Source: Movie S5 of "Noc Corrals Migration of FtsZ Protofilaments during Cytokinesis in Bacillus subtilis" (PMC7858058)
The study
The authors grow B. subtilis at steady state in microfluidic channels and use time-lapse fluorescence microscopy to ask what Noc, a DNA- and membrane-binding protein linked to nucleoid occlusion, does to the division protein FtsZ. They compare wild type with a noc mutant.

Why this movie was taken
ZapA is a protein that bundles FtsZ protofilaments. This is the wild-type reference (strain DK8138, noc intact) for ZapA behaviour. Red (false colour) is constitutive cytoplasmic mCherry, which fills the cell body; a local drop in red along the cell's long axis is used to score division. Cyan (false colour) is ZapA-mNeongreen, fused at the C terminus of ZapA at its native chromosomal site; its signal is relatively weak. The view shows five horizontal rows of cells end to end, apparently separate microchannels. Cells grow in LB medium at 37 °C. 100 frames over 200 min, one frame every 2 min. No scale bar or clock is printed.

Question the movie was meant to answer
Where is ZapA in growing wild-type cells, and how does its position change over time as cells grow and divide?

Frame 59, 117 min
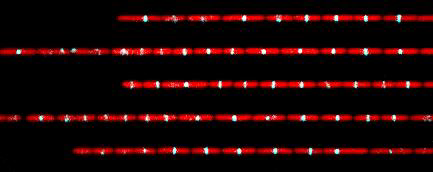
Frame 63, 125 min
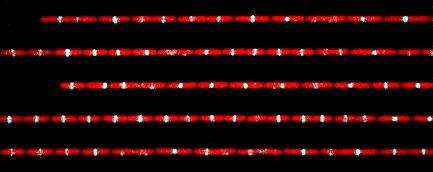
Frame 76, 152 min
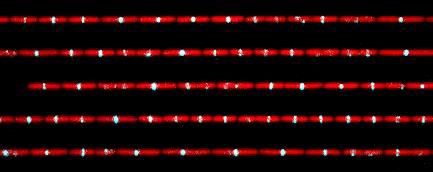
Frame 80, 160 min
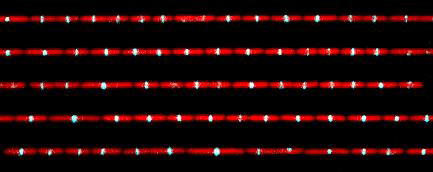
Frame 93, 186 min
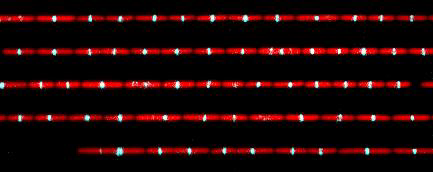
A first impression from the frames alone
Sisters load ZapA unequally, and the slow loader releases its ring later. Seen, as followed in the notes: in two pairs one sister gains a firm band early while the other stays speckled or faint. The early loaders release 18 and 21 min after the mother, and the late loaders after 30 and 39 min. Inference: sisters may inherit different FtsZ/ZapA shares from the closing septum, so ring assembly time becomes a source of division-time variation between sisters. Unequal size or chromosome state at birth could cause both delays.

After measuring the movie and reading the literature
Sister bacteria that build rings late divide later
When a Bacillus subtilis cell splits, the sister that builds its division ring later usually finishes dividing later too; unequal birth size adds to this, and what makes one sister late was not shown.

First, what is missing. No test here shows cause, the movies clip faint protein so inherited share cannot be measured, and early ring brightness by itself did not order sisters once size was matched or opposed in the source movie (14 vs 10 and 14 vs 13 pairs).

A growing B. subtilis cell releases its old ring at the septum and each sister builds a new one at midcell. The first reader saw two pairs in which one sister built its ZapA band promptly and the other finished later. Both are real but nested in one lineage. In pair 1 the sisters released 18 and 30 min after the mother, with band peaks of 129 and 47 and lengths of 22.1 and 19.6 px. In pair 2 they released at about 20 and 38 min, and the slow sister was born about 28% shorter.

Tracking all channels gave 83 sister pairs. The brighter sister released first in 49 and later in 23. The time at which the ring forms is the better marker: among 43 pairs that differ, the earlier assembler released first in 30 and later in 8, and septated first, scored from the cytoplasmic dye, in 26 against 13. In the other 40 pairs both sisters assembled within the same frame. The wild-type FtsZ movie agrees (29 first, 7 later, of 41) and so does ZapA in noc (20 first, 6 later, of 27). Controlling for birth length and growth rate leaves partial correlations of 0.37, 0.53 and 0.33 with release. The share of sister variance carried is small with ZapA (13% and 8%) and larger with FtsZ (41%). Against this, the noc FtsZ movie has the opposite sign for brightness in 11 poorly tracked pairs, and faster growth also predicts earlier release in the wild type.

Unequal inheritance is not supported in wild type: at handover the displayed protein ratio says little about order beyond length, and prediction appears as rings condense over the next frames. The noc ZapA movie does show some signal at handover, so it stays open. Chromosome state could not be judged. An early ring may simply be further along.

The source paper pools ring timings and does not compare sisters in the text read or figures viewed. It notes that earlier rings in noc do not speed division. The nearest work, from the same group, describes ring splitting, recycling and a critical FtsZ amount; size dependence is also known. What remains new is the pairwise sister count, a modest new case of a known kind.

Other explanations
1. Unequal inherited FtsZ/ZapA share (the first reader's mechanism), about 15%. For: in pair 1 the right sister shows over twice the displayed ZapA and speckle lies right of the collapsing ring at frame 59; in S6 the handover-frame partial rho is -0.30. Against: at handover the partial rho given length is -0.09 (S5) and -0.14 (S1); it strengthens only over frames 1-4 (S5 -0.24, -0.27, -0.20; S1 -0.35, -0.44, -0.38) and by frame 8 is +0.30 and -0.07. The display clips faint diffuse protein, so share is not truly measured.
2. Birth length alone, about 15%. For: it explains pair 2; length vs release rho -0.40 (S5), -0.53 (S6), -0.23 (S1, p=0.058); in S5 and S6 it matches or beats early brightness, including the size-opposed counts. Against: pair 1, and assembly time keeps its partial correlation in all three movies.
3. Chromosome state at birth: cannot tell. Segregation vs ring assembly in S3 rho 0.19, n=16, p=0.47; rho 0.47 with release (n=50) is partly built in because septation deepens the same dip.
4. Artefact (focus, saturation, shared trace): unlikely as main cause. Focus-clean S5 pairs (57) rho -0.43, S6 (54) -0.25, p=0.07. Assembly and release come from one trace, but septation, from the red channel, agrees.

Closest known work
Nearest: PMC7078482 (opened, passages; same group): the B. subtilis FtsZ focus is split into the two daughters, polar disassembly coincides with midcell accumulation, division needs a critical amount of FtsZ in the ring. Left as new: sisters compared pairwise, and the order of assembly holding to division after size and growth control.
PMC9426451 (opened, passages): in E. coli, Z-ring time (ZapA) correlates with FtsN arrival (R 0.77, 0.84), but it argues against a ZapA/FtsZ amount threshold. Other species, not sisters.
PMC6813450 (opened, passages): B. subtilis interdivision time falls with birth length; covers the size part.
PMC8079713 (opened, passages): Z-ring condensation is rapid and stochastic about 10 min before constriction; possible noise source, no sisters in the passages read.
PMC7932692 (opened, passages): sister correlation of E. coli cycle times; no FtsZ hit.
PMC4960620 (not opened, search opening): threshold timekeeper model.

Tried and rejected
Early brightness as the size-independent predictor: narrowed, because size-matched and size-opposed counts in S5 are near even and S6 fails. 'Dim sister divides longer': dropped, brightness does not predict division length; late assembly does weakly (rho 0.28 p=0.01 S5, 0.26 p=0.03 S1, 0.19 p=0.16 S6). 'Late start passed on unshortened': only a null correlation with the later period (0.08, 0.02, 0.06). Size-matched septation vs brightness: not significant in S5 (-0.19) or S6 (-0.19), significant in S1 (-0.43). S2: 11 pairs, opposite sign; tracker fits decondensed rings poorly. S3 nucleoid test underpowered. Visual audit of 8 large-difference pairs: marks fit visible dispersal in most, one S5 pair doubtful (channel 4, frame 36) and still in the set. A check failed on a syntax error and was rerun as a check.

